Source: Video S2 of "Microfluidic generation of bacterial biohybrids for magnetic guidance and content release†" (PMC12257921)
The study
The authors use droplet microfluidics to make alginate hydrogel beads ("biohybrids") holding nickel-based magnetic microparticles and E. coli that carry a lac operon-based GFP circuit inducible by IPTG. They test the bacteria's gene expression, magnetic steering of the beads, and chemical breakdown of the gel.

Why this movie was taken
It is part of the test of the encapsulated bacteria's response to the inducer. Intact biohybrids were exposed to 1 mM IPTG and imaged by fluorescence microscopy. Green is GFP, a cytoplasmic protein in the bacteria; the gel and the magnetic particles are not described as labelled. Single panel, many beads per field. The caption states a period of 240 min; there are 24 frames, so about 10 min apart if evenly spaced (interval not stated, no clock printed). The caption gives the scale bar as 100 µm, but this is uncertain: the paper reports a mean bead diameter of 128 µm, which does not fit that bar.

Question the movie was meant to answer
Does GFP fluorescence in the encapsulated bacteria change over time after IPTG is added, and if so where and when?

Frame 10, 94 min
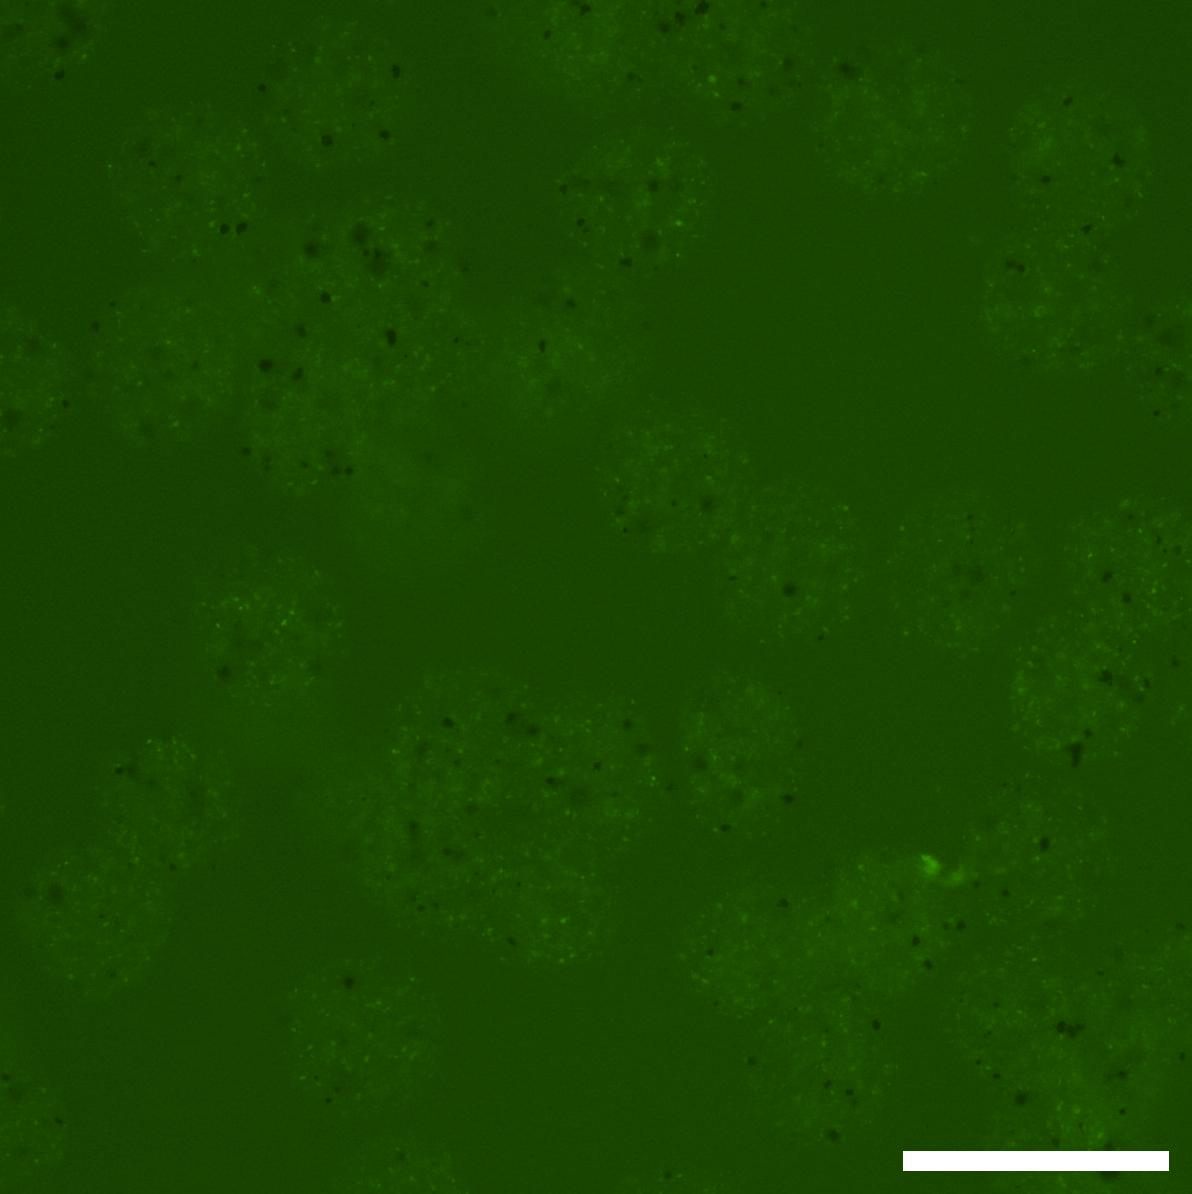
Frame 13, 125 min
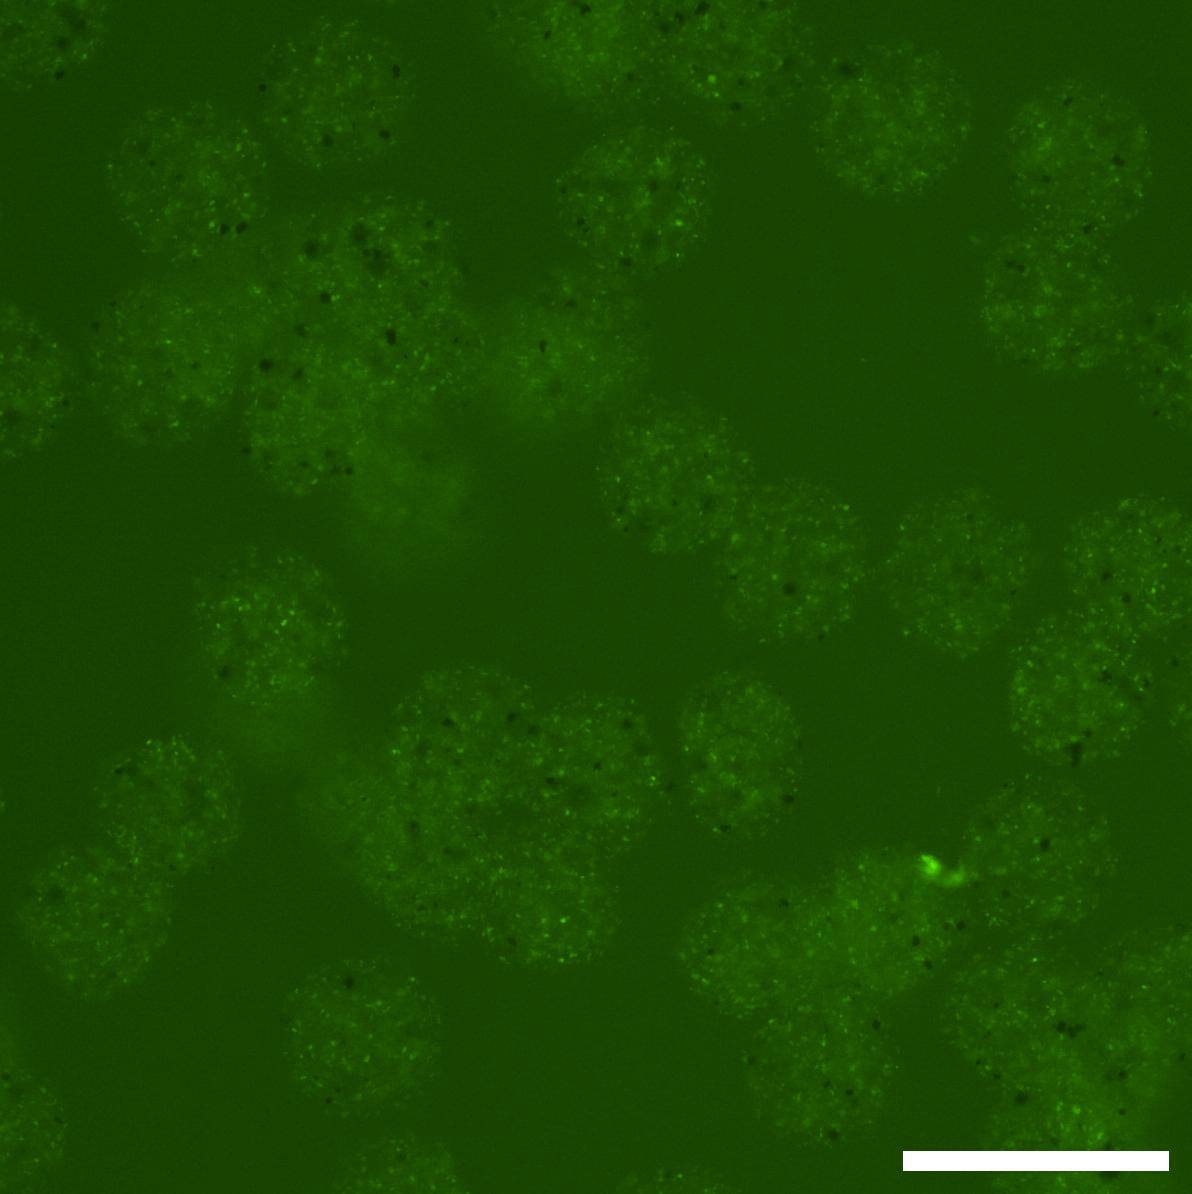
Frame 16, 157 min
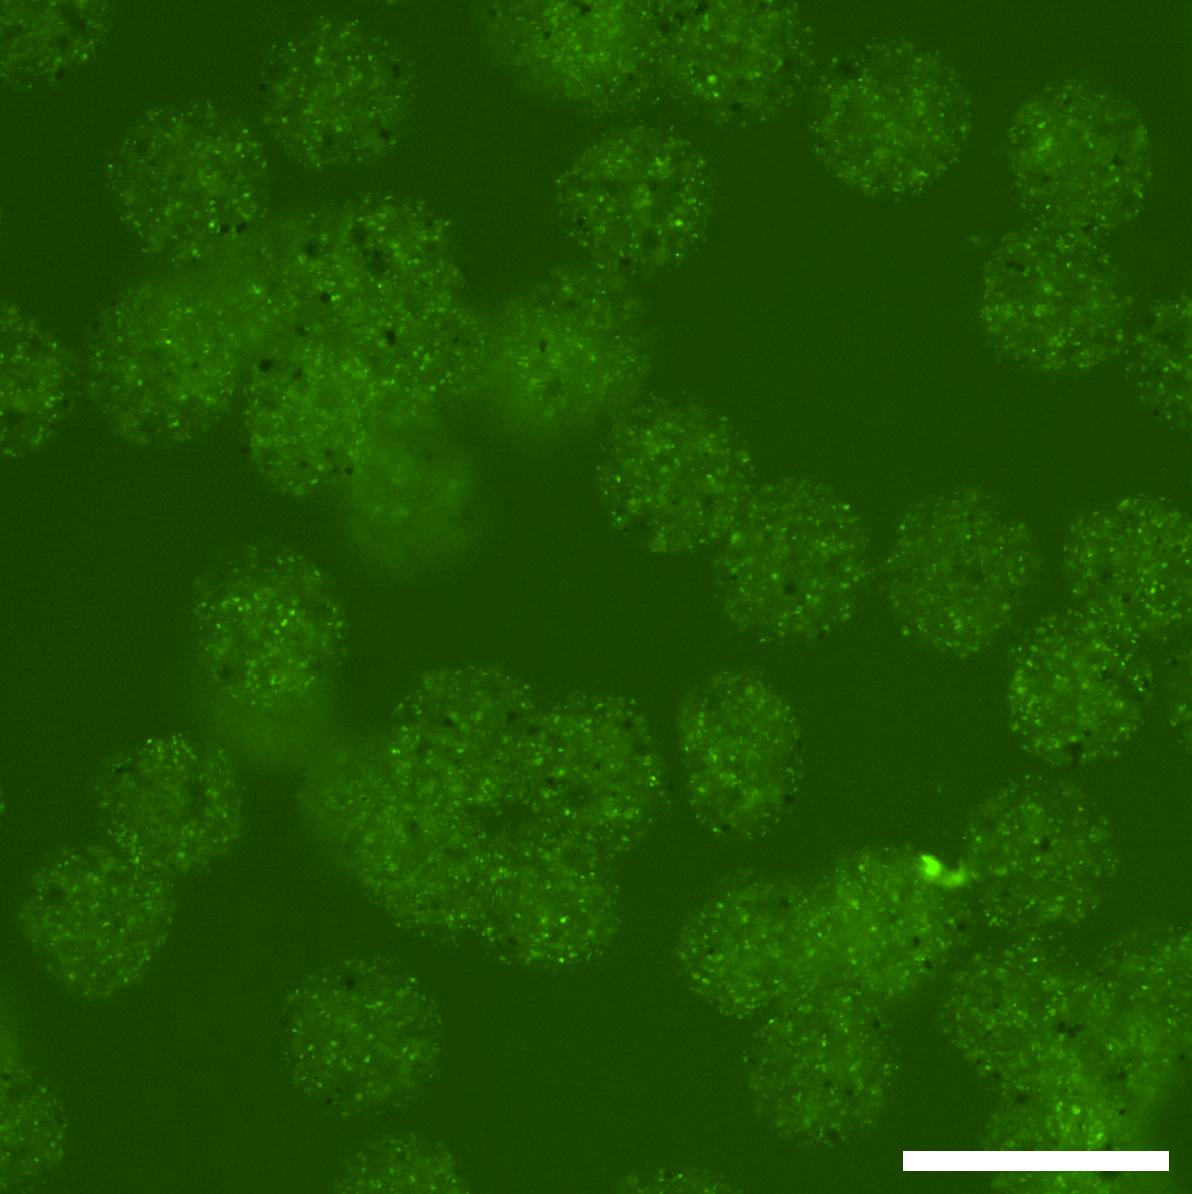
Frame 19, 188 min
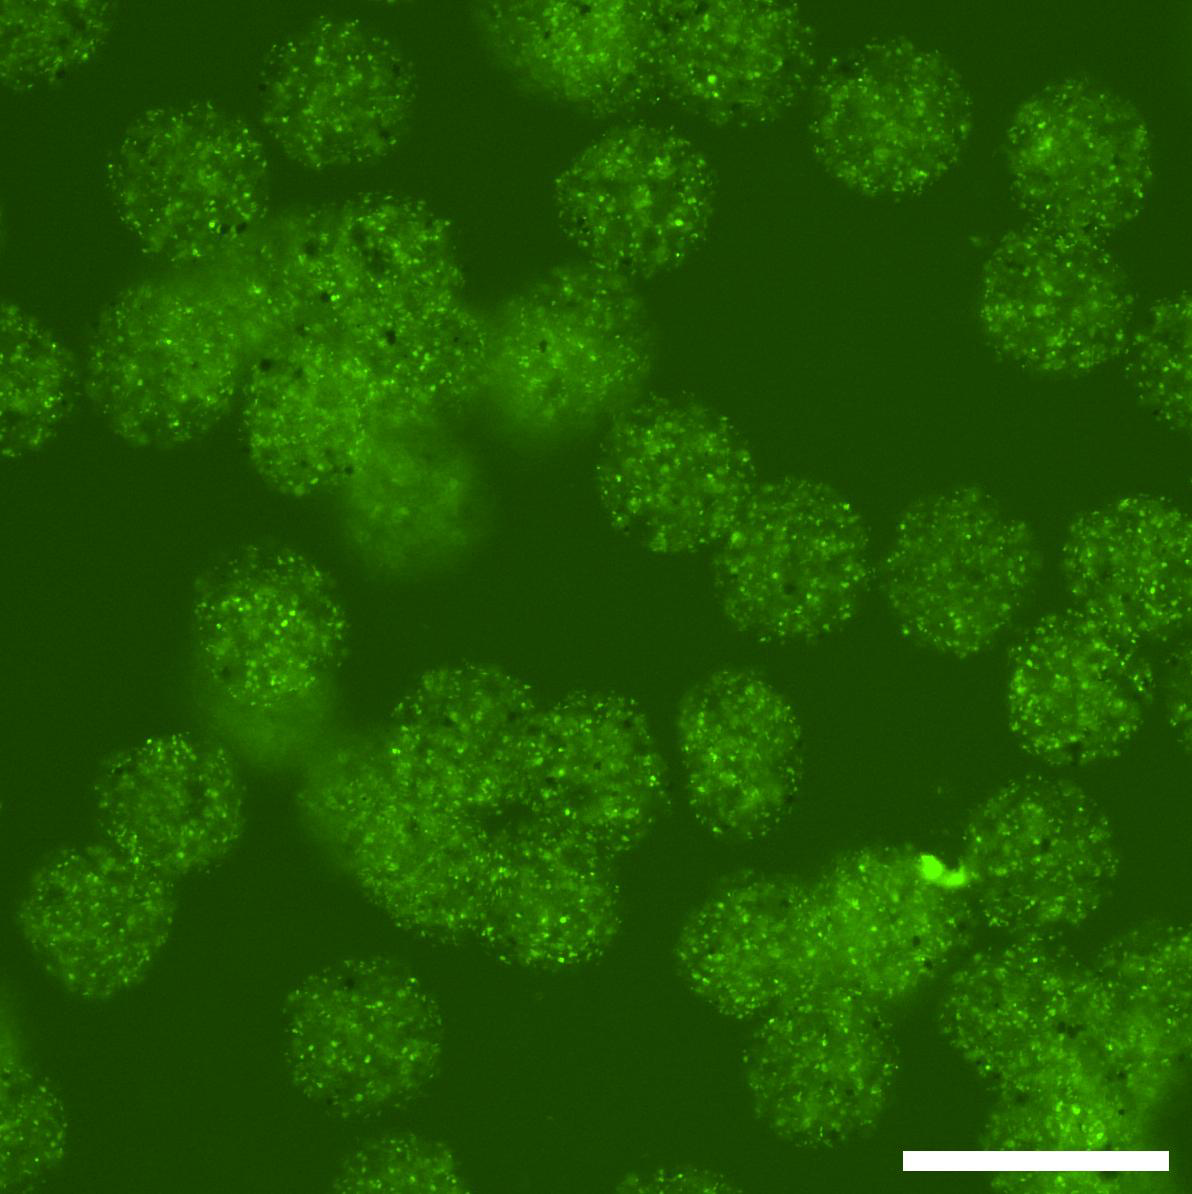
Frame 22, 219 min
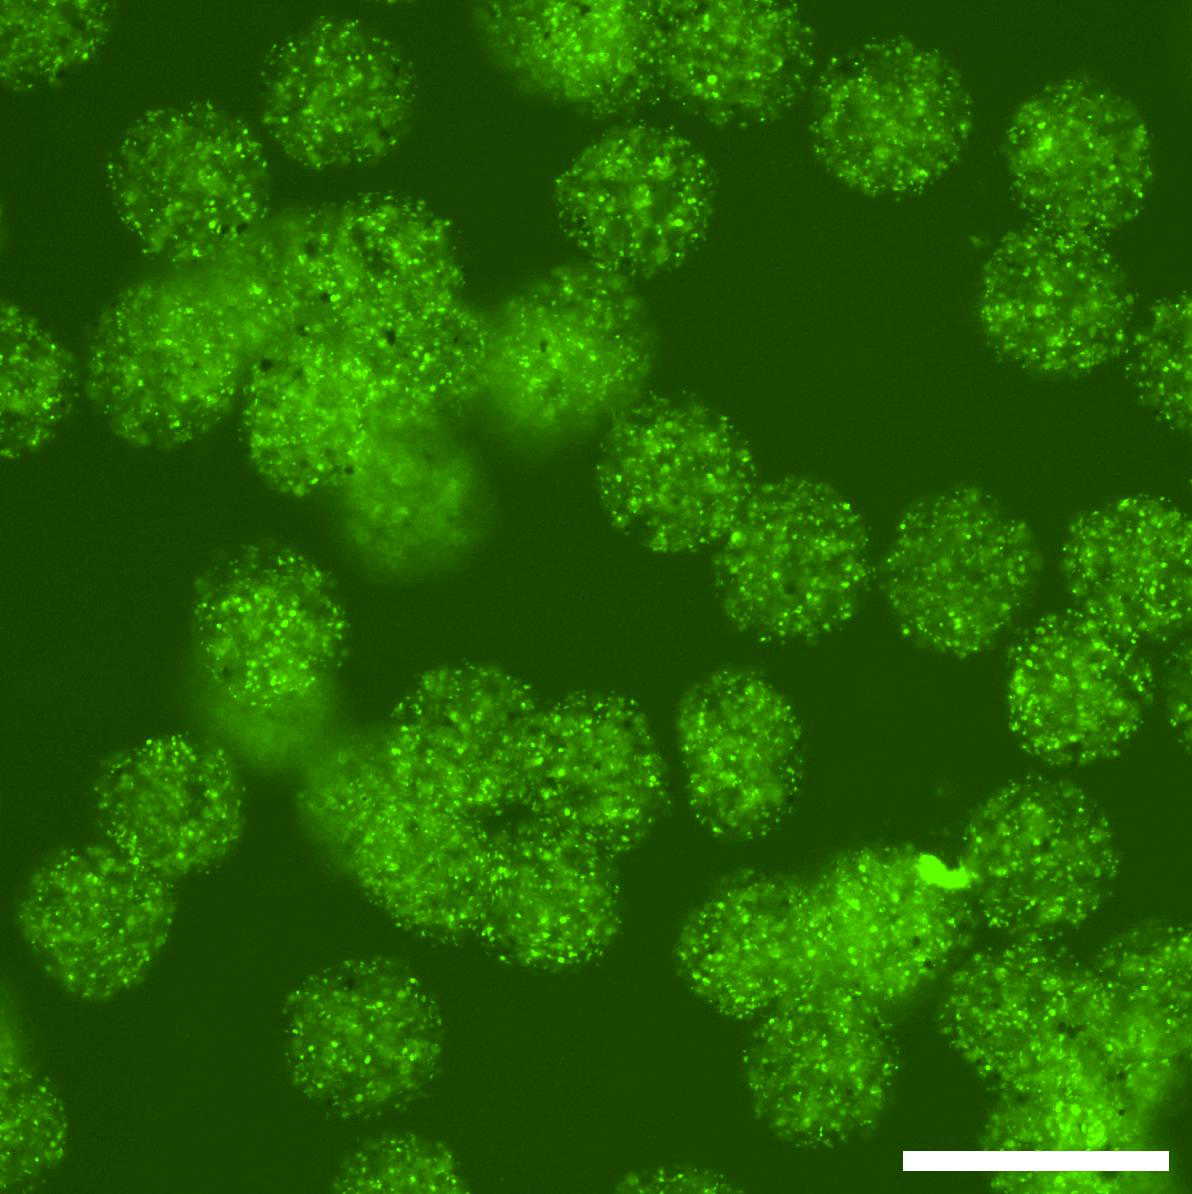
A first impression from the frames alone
GFP rise is steeper than a simple ramp in synthesis and never plateaus, hinting at growth in the gel. Seen: bead signal above the gaps roughly doubles from 94 to 125 min, rises about sixfold from 125 to 240 min, and doubles in about 55 min at the end. Inference: dating onset to about 25 min, the local power-law exponent is near 2 early and nearer 2.5-3 late (rough arithmetic on those figures). Established: a fixed cell number making stable GFP at constant rate gives exponent 1, and a linearly ramping rate gives 2. A late exponent above 2 favours a multiplying population or positive feedback in inducer uptake (lactose permease, if the strain has it). A nonlinear display could produce the same curve.

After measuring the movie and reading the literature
Glow in gel beads rises faster than linearly
After the inducer was added, all 29 gel beads measured brightened along a steepening curve for four hours; the paper already plots this rise, and the curve alone cannot tell bacterial growth from slow multi-step protein production.

The first reader saw bead fluorescence rise faster than a ramp in synthesis, without a plateau, and suspected bacterial growth in the gel. The curve is real. Its cause is untested, because no movie or figure counts cells per bead or arrests growth.

Seen: signal above the gaps doubles from 94 to 125 min and rises about sixfold from there to 240 min (23 unclipped beads of 29). Over the whole movie a cubic beats a quadratic, a straight line and an exponential in 29 of 29 beads. Doubling time lengthens from 30 to 50 min in 29 of 29, so the paper's word "exponentially" is loose. The last step is the largest in 28 of 29 beads, so there is no plateau, although acceleration levels off. Drift, clipping and display scaling do not explain it, and the shape agrees with the paper's own plot.

Against the reader: taken alone, frames 16-24 are no steeper than a free-onset quadratic, a cubic winning in only 11 of 29 beads. The reported rise in exponent depends on the onset chosen.

Does the shape show growth? No. The supplement names the host as BL21(DE3) with a pET plasmid. Inducer there first builds up T7 polymerase, which then makes GFP, so constant cells already give a quadratic. With a slow ramp of induction added, the no-growth model fits at rms 0.33; growth at any doubling time from 80 to 300 min fits at 0.16-0.18. That difference is small beside baseline uncertainty, and the growth rate is left undetermined. Without such a ramp the no-growth model fails (1.13), but the ramp cannot be excluded.

Other evidence is mixed. Colonies enlarge in intact gel in Video S3, one bead, faintly by 4 h and clearly by 6-8 h, and in Figs S7 and S8. Released induced cells lengthen in Video S4. In Video S2 itself, 803 averaged spots brighten without widening, a weak test since even an eightfold colony would hardly show, and 73% of late spots were present by 125 min. I put material growth at about 50% and slow induction at constant cell number at about 40%.

The paper plots the same rise to 360 min (Fig 2c), repeats it in particle-free beads (Fig S6) and reports growth in gel. It does not connect the two or fit the curve. Colony growth with induced protein in gels is also known elsewhere (PMC9189655). What remains is a small correction of wording, and an uncontrolled contrast with bulk cells, which go nearly straight after about 100 min (Fig S5). Interest is low.

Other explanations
1) Constant cell number with slow multi-step induction: about 40%. For: rms 0.33 with a slow ramp; a plain cubic with t0 about 2 min fits frames 9-24 at 0.09; late part quadratic; bulk culture (Fig S5) also accelerates before going nearly straight; timelapse temperature not stated. Against: it needs a ramp or maturation of hundreds of minutes, long for saturating inducer, and growth models still fit about twice as well. 
2) Lactose-permease feedback: about 5%. For: BL21(DE3) is generally held to keep permease (established knowledge, untested here). Against: 1 mM IPTG is normally saturating. 
3) Display nonlinearity, clipping or focus as main cause: about 3%. Against: agrees with Fig 2c; clipping 0.5%. 
4) Pure exponential at constant expression: under 2%. Against: doubling lengthens in 29 of 29 beads; loses to cubic in 29 of 29. 
5) Slow IPTG entry: under 2%. Against: calcein, a larger molecule, fills the bead at once (Fig S4).

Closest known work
PMC12257921 (source, opened in full) is nearest: same curve plotted and growth in gel shown. Left over: only that the rise is slower than exponential, and that growth and slow induction cannot be told apart. PMC9189655 (opened, passages) is the nearest other paper: E. coli in Pluronic gels form colonies while light-induced RFP is followed for 12 h, output reflecting growth and per-cell production; different gel and induction. PMC12152833 (opened, passages): mCherry and colony growth in confined E. coli Nissle. PMC7137236 (opened, passages): T7-driven GFP in BL21(DE3) impairs growth only marginally; liquid culture. PMC10639102 (abstract opening only): IPTG transport as a rate-limiting step.

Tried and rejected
Spot width as a colony-size test: no widening, but little power by simulation. Autocorrelation width: 3.54 to 3.66 px, frames 13-24, the small late rise coinciding with clipping. Spot count as cell number: rises with signal-to-noise. Late-frames-only exponent test: came out against 'above 2' (11 of 29). S4 as a growth control: cells settle into focus early, field differs. Figure curves were read by eye. The cascade-model search found nothing relevant. I lowered growth from about 60% to 50% after a check.

